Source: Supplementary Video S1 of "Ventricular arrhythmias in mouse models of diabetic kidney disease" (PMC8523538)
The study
The authors use optical mapping of isolated, Langendorff-perfused hearts to compare electrical activity in wild-type mice and two models of diabetic kidney disease: Lepr db/db eNOS−/− (2KO) mice, and mice given a high fat diet plus low dose streptozotocin.

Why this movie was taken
It is the comparison recording for a second movie (Video S2). The text does not say which mouse group this heart came from. By the methods, the heart is stained with the voltage-sensitive dye di-4-ANEPPS (green excitation, emission above 610 nm), which reports membrane potential, and blebbistatin is added to suppress contraction. The view is the anterior surface of the right and left ventricles, in a mapping field of 10 × 10 mm, with a camera acquiring at 2000 Hz. It is a single panel; the printed clock is in ms, from 31 to 521 ms in the usable frames shown. No scale bar is visible. How voltage is displayed over the grey image is not stated, and the dark line is not labelled.

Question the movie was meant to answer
Where and when does electrical activity appear on the ventricular surface, how does it spread, and does the pattern repeat?

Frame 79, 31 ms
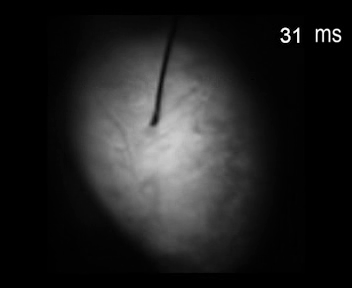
The ventricles of an isolated mouse heart face the camera, kept alive by perfusing their coronary arteries, with blebbistatin added to block myosin while leaving the action potential largely intact. The recording's own title card names the state: sinus rhythm in a wild-type mouse. Each beat should therefore start in the sinus node and reach the ventricles through the His-Purkinje network, which delivers excitation to several sites almost together. At each site sodium channels depolarise the myocytes within about a millisecond, and current through gap junctions brings neighbours to threshold. A beat started at one point in the muscle would instead have to spread cell to cell, faster along the fibres than across them. Where excitation first breaks through to the surface is what the recording can show.

At 31 ms no voltage signal is displayed over the muscle, so the ventricles are probably at rest between beats. The grey heart is a still picture under the voltage display, so its shading and surface vessels report neither potential nor movement. The dark rod ending on the anterior wall may be an electrode, but in sinus rhythm it should not set the beat.

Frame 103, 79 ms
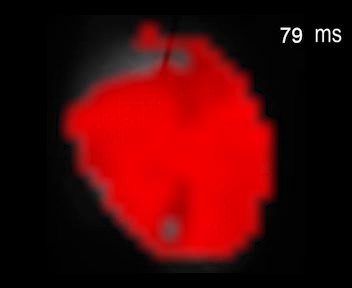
The sinus beat has broken through to the ventricular surface at separate places and spread over nearly all of it within about 2 ms. The muscle showed no signal through 75 ms. At 77 ms two clear islands fired: one on the left ventricular free wall, somewhat below mid-height, and a smaller one near the lower right ventricular margin. Fainter spots appeared at the apical left ventricle and on the right ventricular side of the rod's tip. By 79 ms about nine tenths of the surface that this beat activates was depolarised.

Islands in both ventricles, separated by resting muscle, fit impulses arriving through both bundle branches and their Purkinje fibres. If the mapped field fills the picture, some muscle active at 79 ms lay up to 4 mm from any island, which would need about 2 m/s, far above cell-to-cell conduction. More sites probably broke through between the two moments. In other mouse hearts, Purkinje contacts with the left ventricular wall are densest 20 to 30% of the way from apex to base [PMC7957598].

A strip at the base on the right ventricular side, plus small spots near base and apex, show no signal. They may activate later, or their dye signal may be too weak to count.

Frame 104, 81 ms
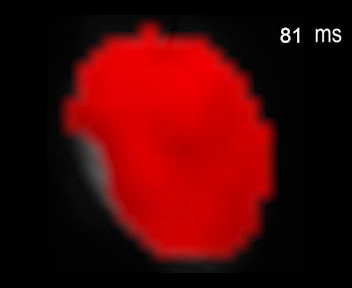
Excitation has now reached the last resting muscle at the base. The strip on the right ventricular side and the small silent spots all depolarised within 2 ms, so they were activating late rather than lacking dye signal. A late base fits the breakthroughs seen at 77 ms, which lay lower on both ventricles; in other mouse hearts Purkinje fibres are nearly absent from the base of the left ventricle [PMC7957598]. Basal muscle now gives the stronger signal, while the mid-wall and apical muscle have weakened. If the display follows voltage, the base is near its action potential peak and the rest is just past it. Mouse ventricle has a large transient outward potassium current that begins repolarisation within milliseconds.

The right ventricular margin below the base has lost its signal. It was not among the breakthrough sites, and its signal was already weak at 79 ms, so early repolarisation there may simply have fallen below threshold sooner because dye signal is weak at the curved edge.

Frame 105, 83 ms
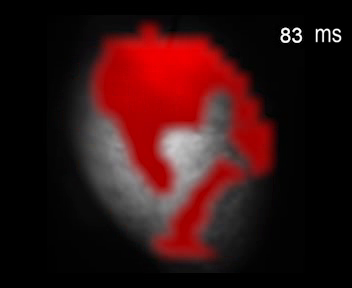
Much of the ventricular muscle is now leaving the early peak of its action potential, and the base is the last to follow. Over these 2 ms the signal disappeared from the right ventricular free wall, a mid-wall patch that was already the weakest interior spot at 81 ms, and the apical left ventricle. The base stays strongest, with tongues of active muscle still reaching toward the apex and along the left ventricular margin.

The right ventricular breakthrough held its signal for less than 8 ms, and the mid-wall patch, still silent at 77 ms, for less than 6 ms. If the display follows voltage, this fits early repolarisation by transient outward potassium current as sodium channels inactivate, with the cells not yet at rest.

Activation order explains only part of the pattern. The right ventricular breakthrough fired early and is now silent, and the late base persists. But most of the left ventricular breakthrough still holds signal, although the mid-wall patch that fired after it has lost its own. Regional differences in repolarisation or in dye signal probably contribute.

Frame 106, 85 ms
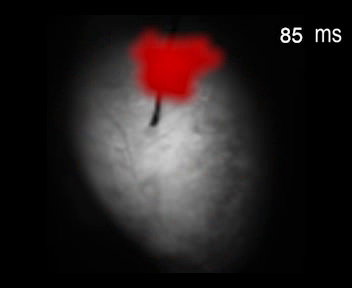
The early signal has now ended across nearly the whole anterior wall, leaving one group of basal myocytes above the display threshold. Within 2 ms the signal left the apical tongues, the left ventricular margin and most of the right ventricular base. Such a broad collapse suggests that neighbouring myocytes, having fired nearly together, are repolarising through their own potassium currents in near-synchrony. The remaining basal muscle is also weaker than its peak at 83 ms, so it is probably on the same path.

This last patch surrounds the rod's shaft, where muscle fired late, so late activation probably explains part of its persistence, though the base may also repolarise more slowly at first.

Muscle without signal may still be partly depolarised and refractory. In other mouse ventricles, half of repolarisation is reached in roughly 3 to 9 ms but 90% takes tens of milliseconds [PMC10250535]. A display tuned to the upstroke rather than voltage could also produce so brief a signal.

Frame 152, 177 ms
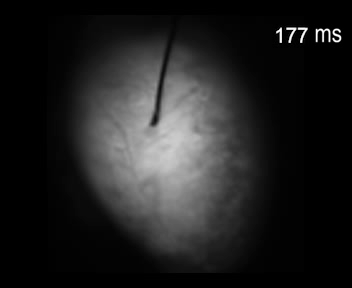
The last active basal muscle faded by 93 ms, and no part of the anterior wall shows a new activation from then through 177 ms. The ventricles have probably returned to rest. In other mouse hearts, the action potential ends within roughly 40 to 80 ms, so potassium currents should by now have restored the resting potential and let sodium channels recover from inactivation. Muscle that is excitable again but stays silent argues against sustained re-entry on this surface, since a circulating wave would keep re-exciting it.

The cycle therefore exceeds 100 ms from the first breakthrough, which fits the slow sinus rhythm of an isolated heart awaiting its next impulse.

The signal at most places lasted only about 4 to 8 ms, briefer than a typical mouse action potential, which supports a display that omits late repolarisation. Contraction cannot be judged, because the heart is shown as a still picture beneath the signal.

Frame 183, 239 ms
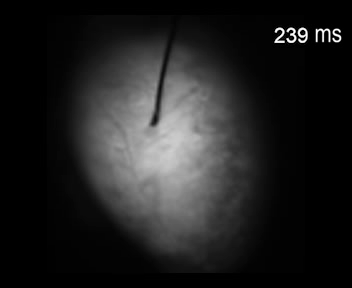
The ventricles stay at rest through 239 ms: no part of the anterior wall shows a new activation, 162 ms after the last beat first broke through. Potassium current through inward rectifier channels probably holds the myocytes near their resting potential. Their sodium channels should be available again, so the muscle is most likely waiting for an impulse rather than refractory.

The cycle now exceeds 162 ms, or fewer than about 370 beats per minute. That is plausible for a sinus rhythm in an isolated mouse heart without sympathetic drive. The continued silence also shows no ectopic beat or rapid re-entry on this surface. The atria give no readable signal here, so a slow sinus node cannot be separated from impulses blocked at the atrioventricular node.

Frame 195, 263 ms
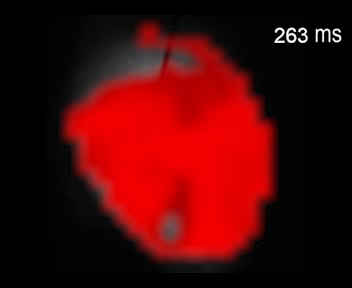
The ventricles have fired again, and the impulse has taken almost the same route. The muscle was silent through 259 ms. At 261 ms the left ventricular free wall broke through, with faint spots near the lower right ventricular margin and at the apical left ventricle, each at nearly the place seen at 77 ms. By 263 ms about nine tenths of the surface this beat activates is depolarised, and the same right ventricular basal strip and small spots near base and apex remain silent. Muscle beside those spots is weaker, probably because its upstroke began later.

Breakthrough repeating at the same separate sites in both ventricles is what delivery through the same Purkinje exits predicts. If the field fills the picture, over a third of the muscle active at 263 ms lay more than 1.6 mm from any island, too far for cell-to-cell conduction at 0.8 m/s or less in 2 ms, so other exits probably fired as well.

The islands are smaller than at 77 ms, so this beat is caught slightly earlier. The cycle is therefore about 184 ms, or 326 beats per minute, compatible with slow sinus rhythm. One interval cannot establish regularity; a steady rhythm predicts the next breakthrough near 445 ms.

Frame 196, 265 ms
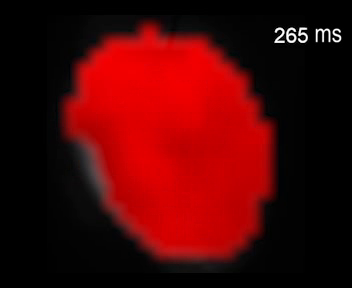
The second beat has completed its spread as the first did: excitation has now crossed the basal strip on the right ventricular side and filled the small silent spots near base and apex, all within 2 ms. If the field fills the picture, the farthest resting muscle in the strip lay about 1.4 mm from muscle already active, so a front would need roughly 0.7 m/s. Paced wild-type mouse ventricle conducted at about 0.2 to 0.35 m/s in one study [PMC3106008], so part of the strip was probably already nearing threshold, or was entered from deeper muscle.

The earlier-firing muscle is already past its peak. The right ventricular margin below the base has lost its signal, and a mid-wall patch is weaker than its surroundings, in the same places as at 81 ms. Neither was a visible breakthrough site at 261 ms, so locally faster repolarisation, or weak edge signal at the margin, explains them better than being first to fire.

Matching phases 184 ms apart strengthens the case for a repeating route.

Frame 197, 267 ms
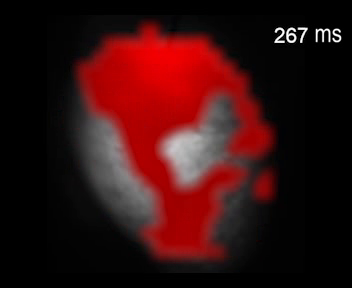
The second beat is leaving its early peak in the same regional order as the first, so the sequence repeats through early repolarisation as well as activation. Within 2 ms, loss of signal has widened inward from the right ventricular margin, opened in the mid-wall patch that was weakest at 265 ms, and taken apical left ventricle, while basal muscle stays strongest, matching 83 ms. The mid-wall patch, still silent at 261 ms, has fired and lost its signal in less than 6 ms, consistent with transient outward potassium current taking over as sodium channels inactivate.

Most of the left ventricular breakthrough still holds signal, although it fired before the mid-wall patch. Activation order therefore does not set the loss there, and fixed regional differences in channel expression become more likely. The mid-wall patch has the brightest background, so poor dye loading is an unlikely reason for its early loss. The small islands left at the left ventricular margin are probably slight differences around the display threshold, since gap junctions couple neighbouring myocytes. Late repolarisation is probably not displayed, so beat-to-beat alternans in action potential duration cannot be judged.

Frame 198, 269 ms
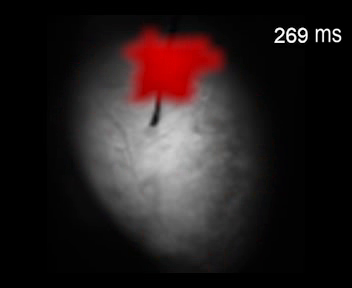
The second beat's early peak has ended over most of the anterior wall, and basal myocytes around the rod's shaft are again the last above threshold, as at 85 ms. Within 2 ms the signal left the apical column, the right ventricular base, the left ventricular margin with its islands, and the muscle at the rod's tip. The remaining patch is also weaker than the base was at 267 ms.

If the field fills the picture, the edge of the signal withdrew about 6 mm from apex to base, an apparent 3 m/s, too fast for cell-to-cell conduction. The myocytes are therefore probably repolarising on their own clocks after nearly simultaneous upstrokes, rather than following a travelling wave.

A late base fits what is known of its wiring: Purkinje fibres are nearly absent from the base of the mouse left ventricle [PMC7957598], and in sheep the outflow tract of the right ventricle activates after both free walls [PMC12259691]. A local effect of the rod on the muscle could also recur there. Each phase from breakthrough onward now matches 184 ms apart, at the 2 ms sampling, so the route is reproducible across these two beats.

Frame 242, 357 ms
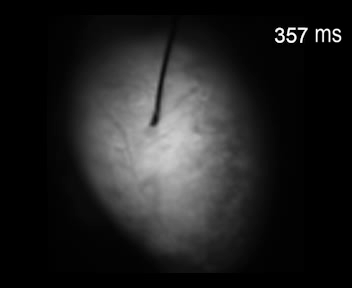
The ventricles have gone quiet after the second beat as they did after the first. The last basal myocytes around the rod's shaft dropped below threshold by 277 ms, 8 ms after 269 ms, and no part of the anterior wall shows a new activation from then through 357 ms.

By timing known from other mouse hearts, this silence spans the second beat's late repolarisation, when uneven recovery between neighbouring regions can let an early impulse block in one and re-enter through another. No premature beat or sustained re-entry appears on this surface, as expected of an undisturbed sinus rhythm. The display probably omits late repolarisation, so small afterdepolarisations that failed to trigger a beat would go unseen.

The muscle is probably resting and excitable again, awaiting the next conducted impulse. Silence 94 ms after the 263 ms activation fits the 184 ms cycle, but only a new breakthrough near 445 ms would test its regularity.

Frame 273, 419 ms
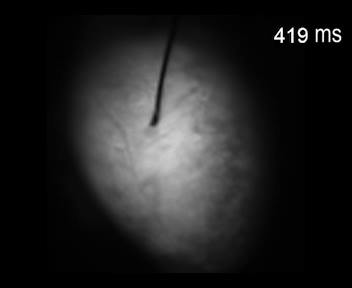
The ventricles remain at rest through 419 ms: no part of the anterior wall shows a new activation, 158 ms after the second beat first broke through. The same point in the first cycle, near 235 ms, was also silent, so the diastolic pause is repeating along with the activation route.

The myocytes are probably excitable for most of this interval, yet none visible here starts a beat. Ventricular muscle normally stays stable because its inward rectifier potassium current outweighs any small depolarising leak. In the sinus rhythm named for this heart, the timing is set upstream by sinus node cells, which in other mouse hearts drift to threshold through HCN current and calcium release. Neither the node nor the atria can be read here.

This silence excludes a second interval much shorter than the first. A regular rhythm still predicts breakthrough near 445 ms, about 26 ms ahead.

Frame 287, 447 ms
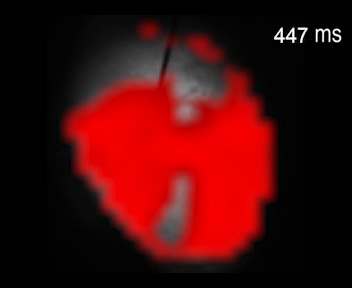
The ventricles have fired a third time, when a regular rhythm predicted. No activation was visible at 445 ms, yet by 447 ms about four fifths of the surface this beat activates is depolarised. The earlier beats already showed small breakthrough islands at the matching moments, so this beat runs slightly late, by less than 2 ms: the second cycle is 184 to 186 ms, a small variation expected of a pacemaker. For the same reason the view at 447 ms is an earlier phase than at 263 ms, and more muscle is still at rest: the base on both sides of the rod's shaft, a small spot near the tip, and a narrow tongue toward the apex.

This earlier view is informative. The apical tongue is resting between active right and left ventricular muscle, with the apical rim below it already active. The first two beats broke through on either side of it, so separate fronts, probably fed by the right and left bundle branches, would converge there. So much muscle firing within 2 ms again fits many Purkinje exits rather than one spreading front. Faint active islands at the extreme base could be another entry site or weak edge signal.

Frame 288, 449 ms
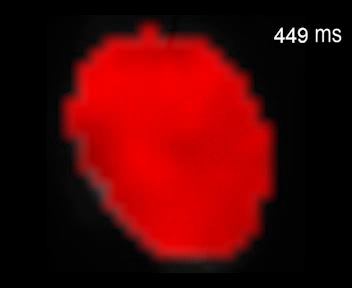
The third beat has finished spreading over the visible anterior wall. Within 2 ms the basal myocytes on both sides of the rod, the spot near its tip and the apical tongue have all depolarised. The tongue was at most about 0.8 mm wide, so fronts advancing about 0.4 mm from each side at roughly 0.2 m/s would close it if the field fills the picture, well within reach of cell-to-cell conduction. That fits right and left ventricular fronts merging there. The basal muscle lay up to about 1.6 mm from muscle already active; a front would need about 0.8 m/s, so the base was probably also entered from the basal rim or from deeper muscle, or was already nearing threshold.

Left ventricular muscle has weakened since 447 ms, as have the right ventricular margin and the mid-wall patch, probably as early repolarisation begins. Most of the right ventricular margin still has signal, whereas it was lost at 81 and 265 ms. This supports a slightly earlier phase, and so a second cycle slightly longer than 184 ms on the same route.

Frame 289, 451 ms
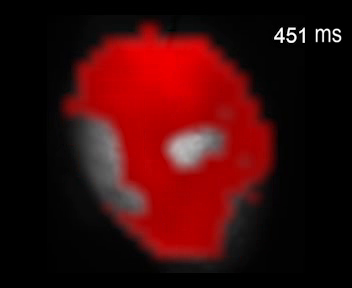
The third beat is entering early repolarisation in separate regions, as both earlier beats did, while the base is still reaching its peak. Within 2 ms signal left the right ventricular margin, the mid-wall patch and the apical left ventricle. Two fading pockets between that patch and the left ventricular margin suggest more local losses rather than a travelling wave. Basal muscle beside the rod's shaft is now the strongest.

Activation order predicts part of this pattern: the base and the apical tongue, both resting at 447 ms, still hold signal. But the left ventricular free wall where the earlier beats first broke through also holds signal, while the mid-wall patch and apical left ventricle, which fired after it in those beats, have lost theirs. Transient outward potassium current may drive the loss, with regional differences in its strength shaping the map.

Less muscle has lost signal than at 83 or 267 ms, so this beat is again seen slightly earlier in its course, consistent with a second cycle of 184 to 186 ms and a nearly regular rhythm across these two intervals.

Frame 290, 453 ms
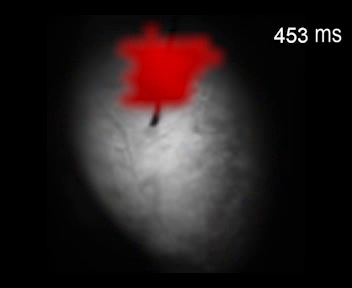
The third beat's early peak has ended over nearly the whole anterior wall, leaving only basal myocytes around the rod's shaft above threshold, as at 85 and 269 ms. Within 2 ms the signal left the apex, the left ventricular margin, the remaining right ventricle and the muscle at the rod's tip. The basal patch is slightly weaker than at 451 ms, so early repolarisation has probably begun there too.

The apical tongue shows that late firing alone does not keep muscle above threshold. It was resting at 447 ms, like the base, and active by 449 ms, yet it has now lost its signal after less than 6 ms while the base persists. The base may have fired up to 2 ms later, but slower early repolarisation there could contribute, perhaps through less transient outward potassium current; that is a guess, since nothing here reports the current. Unequal dye signal, or a local effect of the rod, remains possible.

This phase closely matches 269 ms, again supporting a cycle near 184 ms.

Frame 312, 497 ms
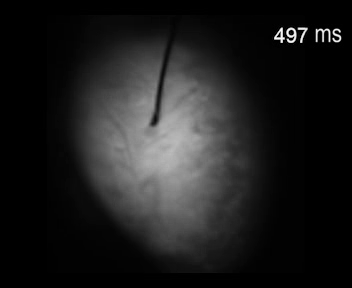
The third beat has also ended without triggering another. The basal myocytes around the rod's shaft, the last above threshold, lost their signal by 459 ms, within 6 ms of 453 ms. This fits basal muscle following the rest into early repolarisation after a short delay, as in the earlier beats. No part of the anterior wall shows activation from then through 497 ms.

By timing in other mouse hearts, many myocytes are probably still completing repolarisation, about 50 ms after firing, as potassium currents restore resting potential and sodium channels recover. The display does not show this phase, so silence here does not yet prove rest. It does argue against an early premature beat or re-entry on this surface.

Three similar beats at intervals of about 184 to 186 ms support an organised, nearly regular sinus rhythm. The next would be due near 631 ms, beyond the usable recording.

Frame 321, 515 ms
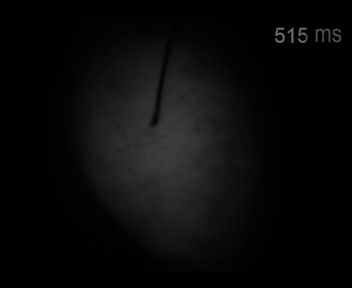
The ventricles stay electrically quiet after the third beat: no part of the anterior wall shows a new activation from 497 to 515 ms. The printed clock dims along with the heart, so the darkening is an editing fade, not a change in membrane potential, dye or perfusion, and a weak late signal would now be harder to see.

By timing known from other mouse hearts, most myocytes are probably finishing repolarisation about 68 ms after the whole wall was first seen active, with inward rectifier current returning them to rest. No early premature beat follows, as after the first two.

Overall, this surface shows three nearly synchronous activations about 184 ms apart. The first two visibly broke through at the same separate sites in both ventricles, and the base around the rod was repeatedly among the last to fire and the last to lose signal. That is the pattern expected when the His-Purkinje system conducts the sinus rhythm named for this wild-type heart. Three beats cannot exclude rarer arrhythmia.

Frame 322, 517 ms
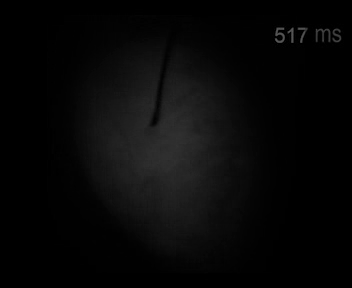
The ventricles remain electrically quiet: no part of the anterior wall shows a new activation between 515 and 517 ms, even with the frame brightened. The dimming is still the editing fade, since the clock darkens with the heart. The myocytes are now about 70 ms past their third activation, and the first two beats were also followed by silence at this phase. This adds 2 ms without an early premature beat, but the display probably omits late repolarisation, so it cannot show whether every region has regained its resting potential.

The ventricular map alone does not identify the sinus node, since atrial stimulation could send impulses down the same His-Purkinje route. It is the recording's title that names sinus rhythm, and the steady, slow cycle agrees with it.

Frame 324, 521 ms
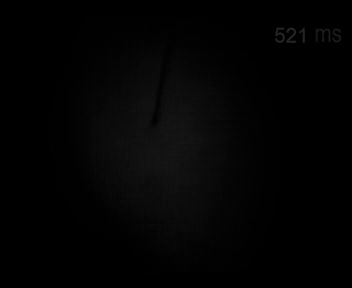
The ventricles stay electrically quiet to the end of the usable recording: no part of the anterior wall shows a new activation between 517 and 521 ms. The darkening is still the editing fade, and a weak or small signal could now be lost in it. By timing known from other mouse hearts, most myocytes about 74 ms after firing are probably at or near resting potential, with their sodium channels becoming available again.

The recording therefore follows the third beat through only about 40% of a 184 ms cycle. It argues against an early premature beat on this surface, but unlike the first two pauses, it cannot show whether the muscle stays quiet until the next impulse. The evidence for a repeating rhythm remains three similar activations and two nearly equal intervals, with the impulse's origin outside what this view reveals.

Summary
Ventricular myocytes depolarise through sodium channels and pass current to their neighbours through gap junctions; potassium currents then restore rest. The recording's title names sinus rhythm in a wild-type mouse. The anterior wall was quiet at 31 ms and fired three times. After silence through 75 ms, the first beat broke through at 77 ms on the left ventricular free wall and near the lower right ventricular margin, with fainter spots at the apical left ventricle and beside the rod's tip. The second broke through at 261 ms at nearly the same sites, without the spot by the rod. The third began between 445 and 447 ms. Most of the surface was active by 79, 263 and 447 ms, and the last basal muscle joined by 81, 265 and 449 ms. Signal was leaving the right ventricular free wall and margin, a mid-wall patch and apical left ventricle by 83, 267 and 451 ms. Only basal muscle around the rod remained by 85, 269 and 453 ms, and it was silent by 93, 277 and 459 ms. Transient outward potassium current may drive this early loss, if the display follows voltage; late repolarisation is apparently not shown. The muscle was quiet between beats and from 459 to 521 ms. Purkinje delivery to several sites probably explains the near-synchrony.

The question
The movie answers most of it. Where: excitation first appears at separate sites in the right and left ventricles. When: at 77, 261 and just before 447 ms. Spread: about four fifths to nine tenths of the surface is active within 2 ms, too fast for one front in the muscle, and the base fills last. Repetition: clear across three beats at intervals of 184 and 184 to 186 ms (about 326 per minute), with matching sequences. The third beat's first sites fall between frames, and further breakthroughs in the first two probably do as well. The pattern fits conducted sinus beats, and the rod does not set it. The companion recording, titled spontaneous ventricular tachycardia in a 2KO mouse, shows the contrast: activity on the surface nearly all the time, in slow sweeps recurring about every 66 ms. No premature beat or sustained re-entry appeared here, but three beats cannot exclude rare arrhythmia.

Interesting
1. At 447 ms a narrow apical tongue was resting between active right and left ventricular muscle, and the first two beats broke through on either side of it. Fronts fed by the two bundle branches may merge there. Fairly sure. Test: map upstroke times from the raw 2000 Hz data, then repeat after right bundle branch ablation, which should shift the merging line.

2. The apical tongue and the base were both resting at 447 ms and active at 449 ms, yet only the base kept signal at 453 ms. Basal myocytes may have less transient outward current, though firing up to 2 ms later could suffice. Low confidence. Test: compare action potentials aligned to each upstroke, with and without a Kv4 blocker.

3. The mid-wall patch lost signal early in all three beats, yet in the first two it fired after the left ventricular breakthrough, most of which stayed active longer. Locally faster early repolarisation may explain this better than activation order. Sure of the pattern, less of its cause. Test: pace from several sites; loss that follows activation order would move, whereas an intrinsic channel difference would stay.

